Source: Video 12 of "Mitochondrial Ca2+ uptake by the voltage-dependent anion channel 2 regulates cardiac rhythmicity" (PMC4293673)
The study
The authors use zebrafish embryos, together with mammalian heart cells and other cultured cells, to study how calcium handling, including calcium uptake by mitochondria, relates to the heartbeat. They alter genes and apply compounds, then look at how the heart moves.

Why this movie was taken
It shows the heart region of a live zebrafish embryo at 2 days post fertilisation. The embryo carries the myl7:VDAC2 transgene (Tg-VDAC2), which lets the mitochondrial outer membrane channel VDAC2 be switched on in the heart by the chemical tebufenozide (TBF). It was injected with a morpholino to knock down NCX1h, a heart-specific sodium-calcium exchanger. The caption mentions no TBF, so this appears to be the uninduced partner of Video 13, in which TBF was given. Single panel, apparently transmitted light, with no fluorescent marker described. No labels, clock or scale bar are visible in the two frames supplied; frame interval and scale are not stated for this movie. The first frame is paler than the last, possibly a video fade-in.

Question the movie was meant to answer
How does the heart move in a Tg-VDAC2 embryo after NCX1h knock-down?

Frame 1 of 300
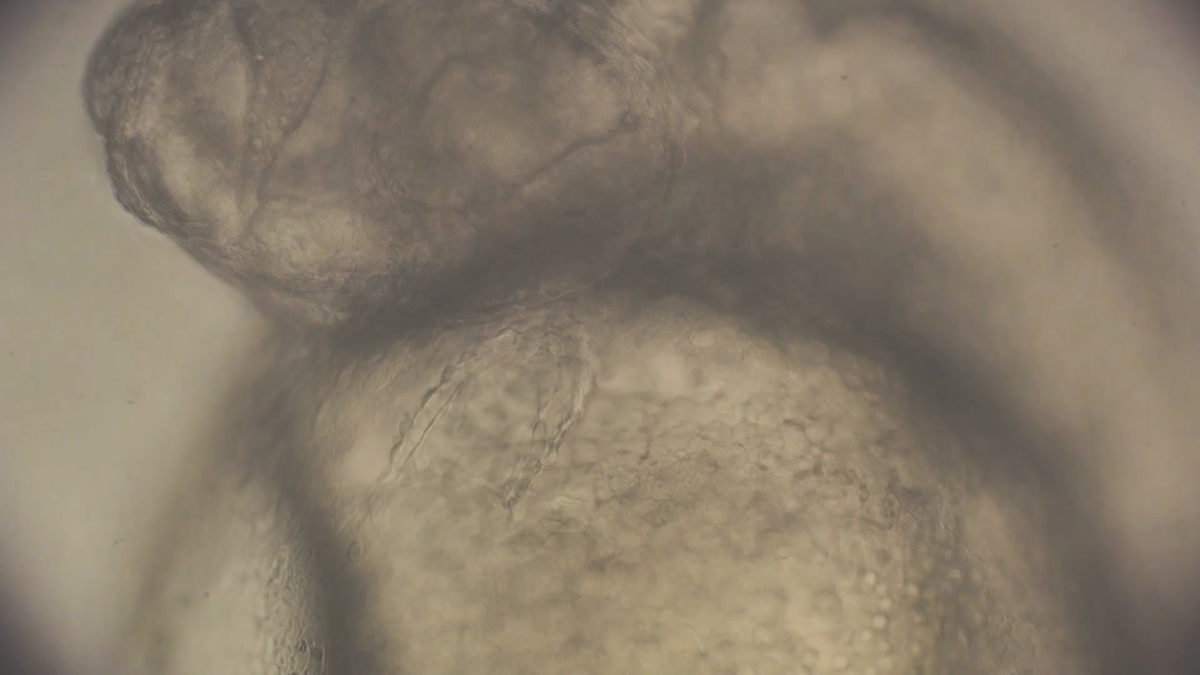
The two-chambered heart of this embryo lies beneath the head and against the yolk, its thin muscle wall lined by endocardium. Normally, a pacemaker at the inflow end starts each beat, and an electrical wave crosses the atrium, pauses at the atrioventricular canal and then excites the ventricle. In each cardiomyocyte, calcium entry and release from the sarcoplasmic reticulum drive contraction. Relaxation requires calcium to be pumped back into that store or exported, largely by NCX1h, while mitochondria take up some through VDAC2 in their outer membrane.

NCX1h knock-down should impair export. In NCX1h mutants (*tremblor*), cardiomyocytes overload with calcium and most hearts fibrillate: single cells contract spontaneously without coordinating (PMC8416314). Without TBF, the VDAC2 transgene should remain largely off, so this embryo probably shows the knock-down's effect alone.

Here one chamber is in focus, domed beneath the head and opening over the yolk. That position suggests the atrium with its inflow end, but chamber identity is uncertain. Each side wall is a pair of fine lines, probably bumpy myocardium outside and smoother endocardium inside, with cardiac jelly between. The clear space around it may be an enlarged pericardial space, as often follows poor pumping, though morpholino toxicity can also cause it. One frame cannot show whether the heart is beating, fibrillating or still.

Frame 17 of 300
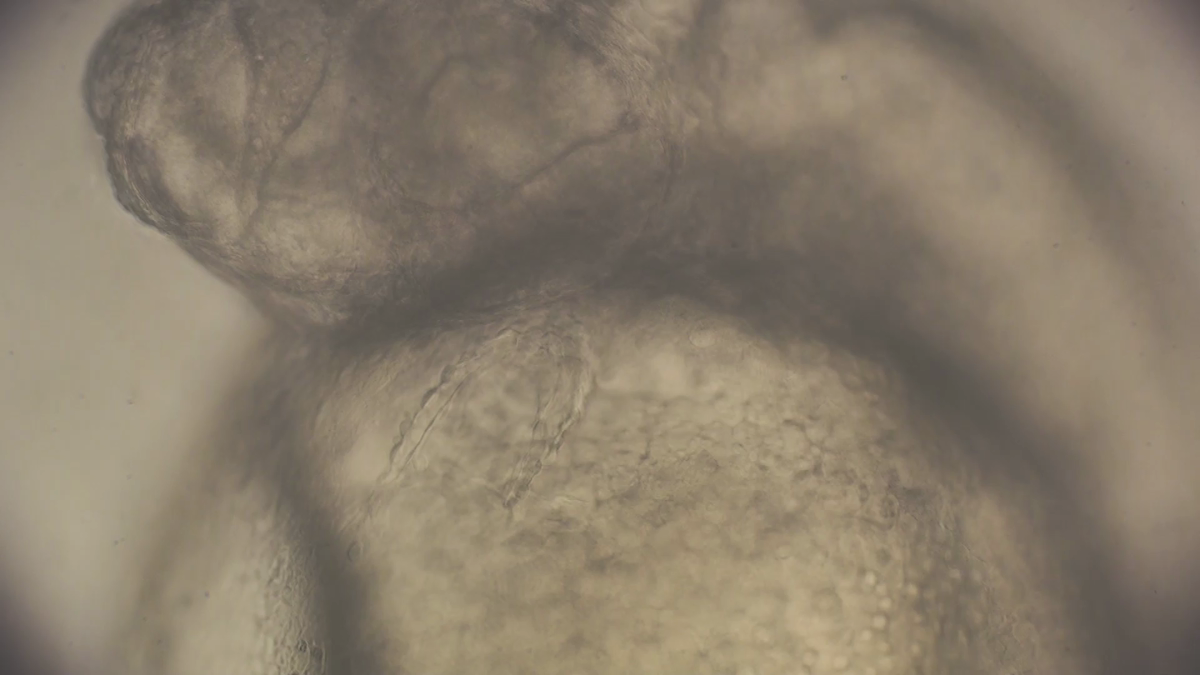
The heart's behaviour cannot be judged over this interval, because the movie opens on a held still picture: frames 1 to 17 repeat one image, and every tissue, not only the heart, is unchanged. The stillness is therefore neither arrest nor a pause between beats.

The still does show the wall's form. The outer, myocardial line carries rounded bumps, each about the size of a cell, while the inner line runs smoother. Outer-curvature cardiomyocytes normally flatten and elongate by two days, and in *tremblor* mutants they fail to do so (PMC5576919). The bumps are probably such rounded cells, although a slack wall would look similar. When live frames follow, the test is whether both walls close together, as in a beat, or single patches move alone, as in fibrillation.

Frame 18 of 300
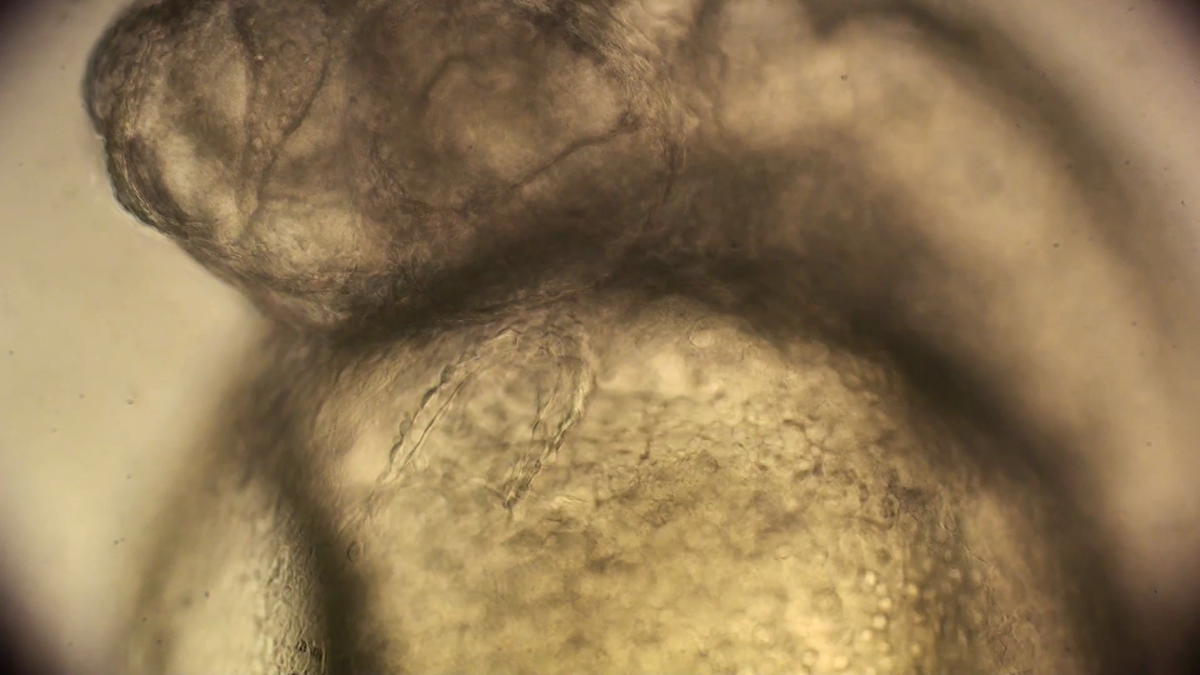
The heart does not visibly contract or relax over this step, in which the held picture gives way to live recording: walls and dome keep almost the same shape. The change in contrast affects the whole embryo at once, so it comes from the video rather than from blood filling or tissue change.

A single frame is too short to capture a beat, so this says nothing yet about rhythm after NCX1h knock-down. From here on, movement can be trusted. Because head and yolk are steady, even a small shift of one wall would be the heart's own: a beat should draw both walls in together, whereas fibrillation should move separate patches at different times.

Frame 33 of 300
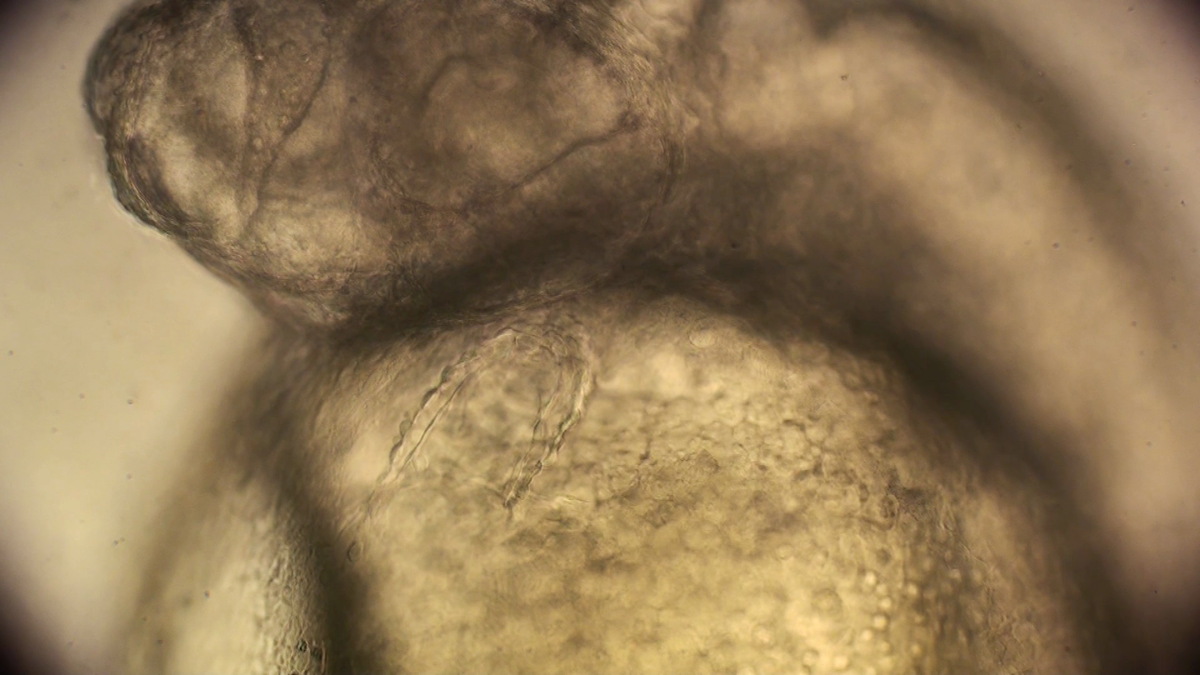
The heart is twitching locally instead of beating. In the snout-side wall, a patch moves inward around frames 22 to 26, relaxes, and twitches again at frames 30 to 31, while the trunk-side wall stays nearly still. Each twitch shifts the wall by only about 1% of the chamber's width and lasts a few frames, under a fifth of a second if the movie plays at ordinary video speed (about 30 frames per second, assumed). Head and yolk do not share these movements.

A pumping beat would bring both walls in together. Here a small group of cardiomyocytes probably shortens alone, without a wave recruiting the rest, as fibrillation predicts. In *tremblor* hearts, cytosolic calcium is raised and its cyclic transients are lost (PMC5576919), so cells may fire from their own calcium release rather than from the pacemaker. Calcium is not visible here, and passive tugging by a neighbouring patch could move part of the wall.

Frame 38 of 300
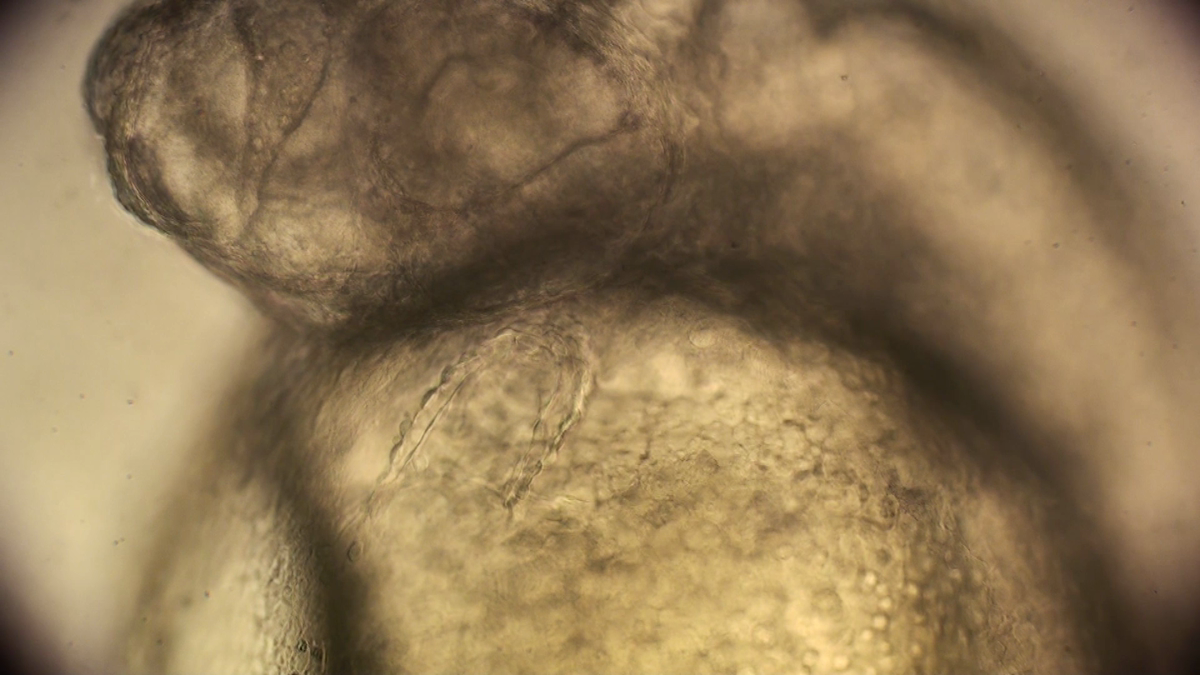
The activity moves to the other wall: the middle and lower part of the trunk-side wall bows very slightly outward, most by frame 36, and starts back by frame 38, while the snout-side wall is now quiet. The shift is under 1% of the chamber's width, and neither head nor yolk moves with it, so body movement is not the cause.

A local outward bow could mean that a patch relaxes, or that contraction elsewhere pushes fluid against a slack stretch of wall; the frames cannot say which. Five frames are too short to define a rhythm, but the walls are taking turns irregularly rather than closing together. This fits cardiomyocytes that have lost a shared trigger after NCX1h knock-down.

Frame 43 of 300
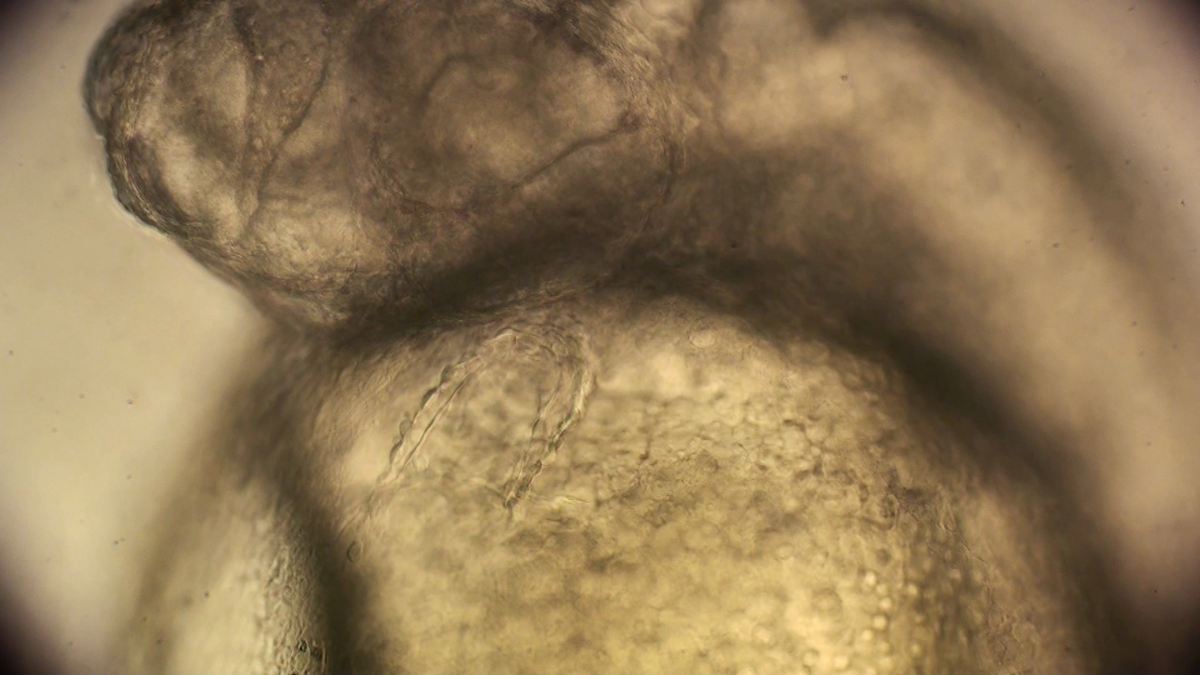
A patch in the middle of the trunk-side wall pulls inward between frames 38 and 43, carrying both the myocardial and the endocardial line with it, by about 1% of the chamber's width. The upper part of the same wall and the snout-side wall hardly move. The shortening is therefore confined to part of one wall and cannot squeeze the chamber.

Such a patch probably contains a few coupled cardiomyocytes whose excitation fails to spread, because their neighbours are still loaded with calcium or refractory. No stream of blood cells crosses the yolk, which fits absent output, although vessels out of focus could hide flow. Zebrafish embryos survive several days without circulation (PMC7554775), so an ineffective heart need not mean a dying embryo.

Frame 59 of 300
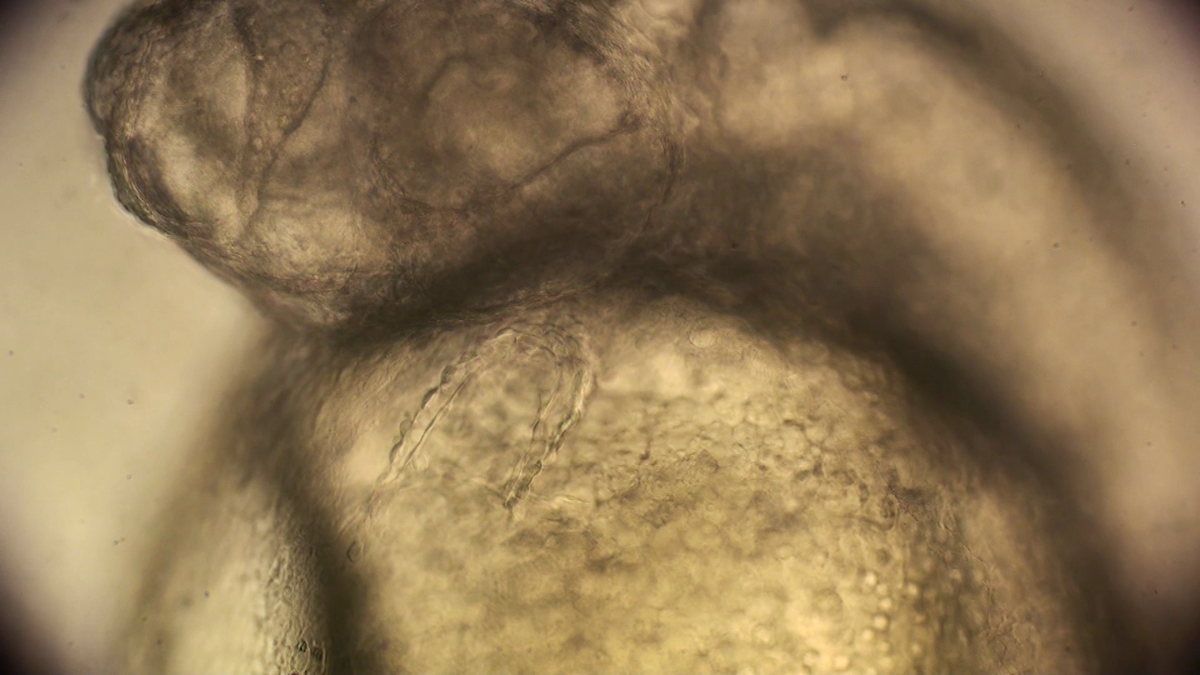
The trunk-side patch stays pulled in until about frame 51, eases, and draws in again around frames 57 to 59. Near frame 53 a weak twitch appears in the snout-side wall, while the upper trunk-side wall stays quiet. Parts of the chamber are thus active at different times and for different durations, and no wave runs along the wall.

The lumen hardly changes width, so these movements cannot move much blood. Weakness may come from the muscle as well as the rhythm: in *tremblor* hearts sarcomeres are disassembled by 48 hours, because calcium overload drives their breakdown (PMC5576919). Probably, cardiomyocytes here have both a disordered trigger and damaged myofibrils, though the movie shows only the small, uncoordinated wall motion that would result.

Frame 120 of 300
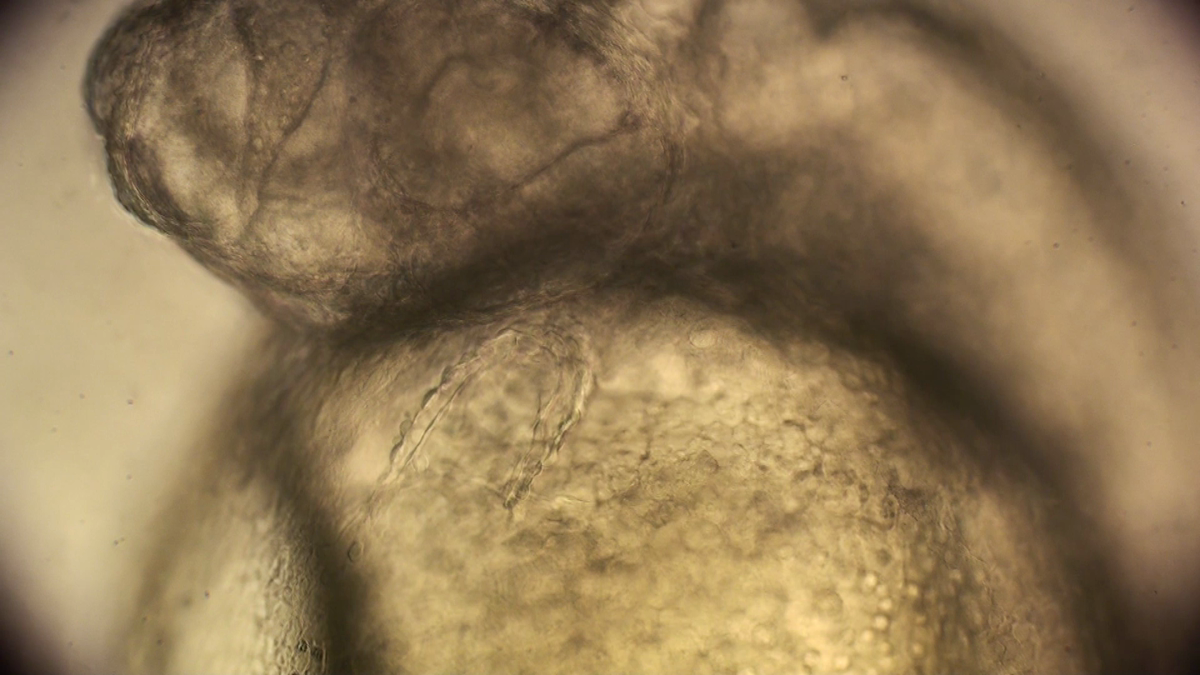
The heart continues to fibrillate, with twitches recurring in both walls but without a common rhythm. The middle of the trunk-side wall is relaxed around frames 61 to 76, pulls in at about 81 to 86, relaxes, and pulls in again at 109 to 114, when the upper part joins it. The snout-side wall twitches at about 80 to 82 and 87 to 93. The two walls overlap once, near frame 81, but at 109 to 114 the trunk-side wall acts with little response opposite, so the overlap looks like coincidence.

The extent of the active patch also changes: sometimes only the middle of the wall moves, sometimes the upper part too. Probably, excitation spreads as far as recovered cardiomyocytes allow and then dies out. No twitch crosses the chamber, so the wall is active without pumping.

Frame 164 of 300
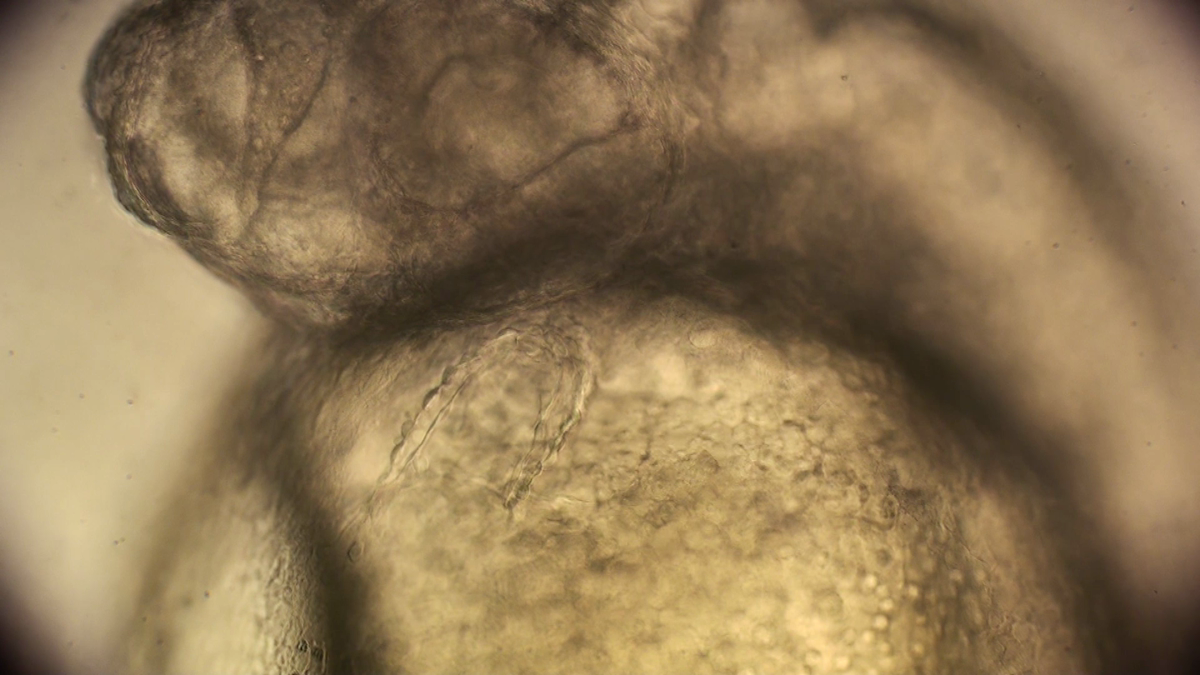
Activity shifts toward the snout-side wall, which gives brief twitches around frames 123, 128 and 152 to 157 and begins a further one near 163. The trunk-side wall is comparatively quiet from about frame 120 onward and sits slightly farther out. The dome also shifts a little, around frame 133.

One wall is therefore nearly at rest for more than a second at the assumed video speed while the other still contracts, which a pacemaker-driven beat should not allow. Complete arrest is excluded as well, because cardiomyocytes are still shortening somewhere. Probably, local calcium release triggers each snout-side patch, and failed recovery or weak coupling keeps it from recruiting the opposite wall. With VDAC2 uninduced, the heart has no extra mitochondrial calcium uptake to quieten such release.

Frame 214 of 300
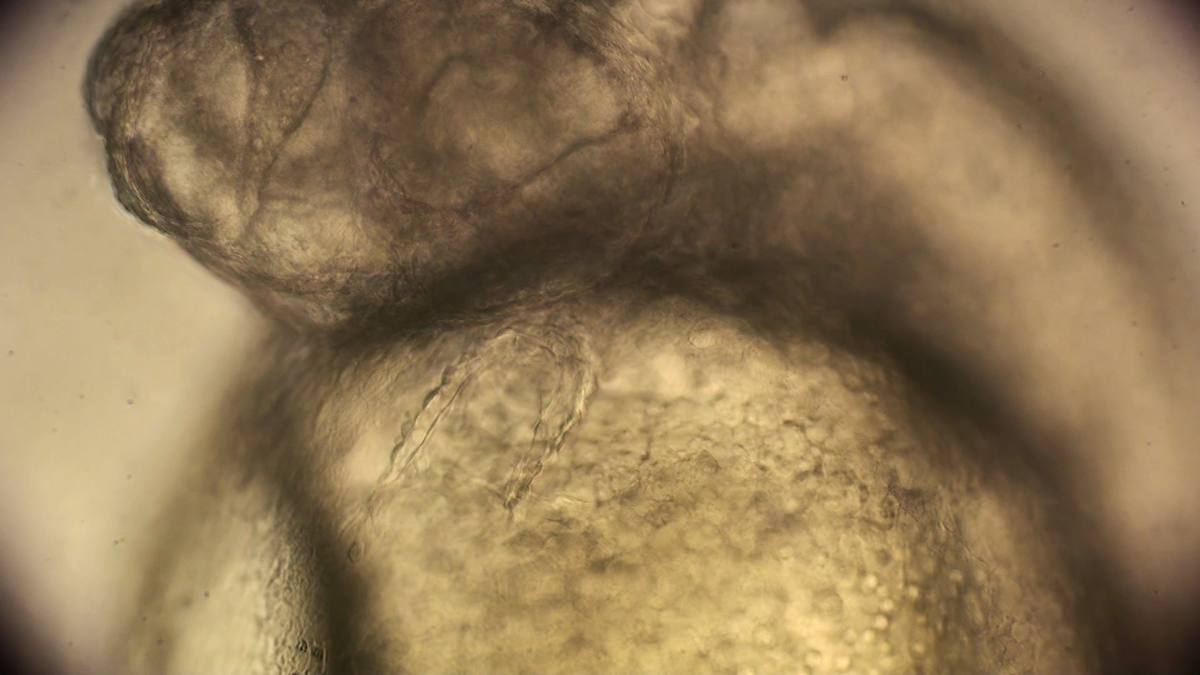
The heart shows several separate twitches in this interval. The snout-side wall completes a clear inward movement at about frames 163 to 169, with only a faint dip in the trunk-side wall. Then the lower part of the trunk-side wall twitches three times, near frames 186, 203 and 211, at uneven spacing, and the snout-side wall follows with another at 211 to 215. The upper trunk-side wall stays quiet through most of this.

The twitches differ in place and interval, and none becomes a wave that narrows the whole chamber. Electrical and calcium activity are not visible, so it is a guess whether each patch answers a wandering electrical wavelet or its own spontaneous calcium release. Either would follow from calcium that is not cleared in step after NCX1h knock-down.

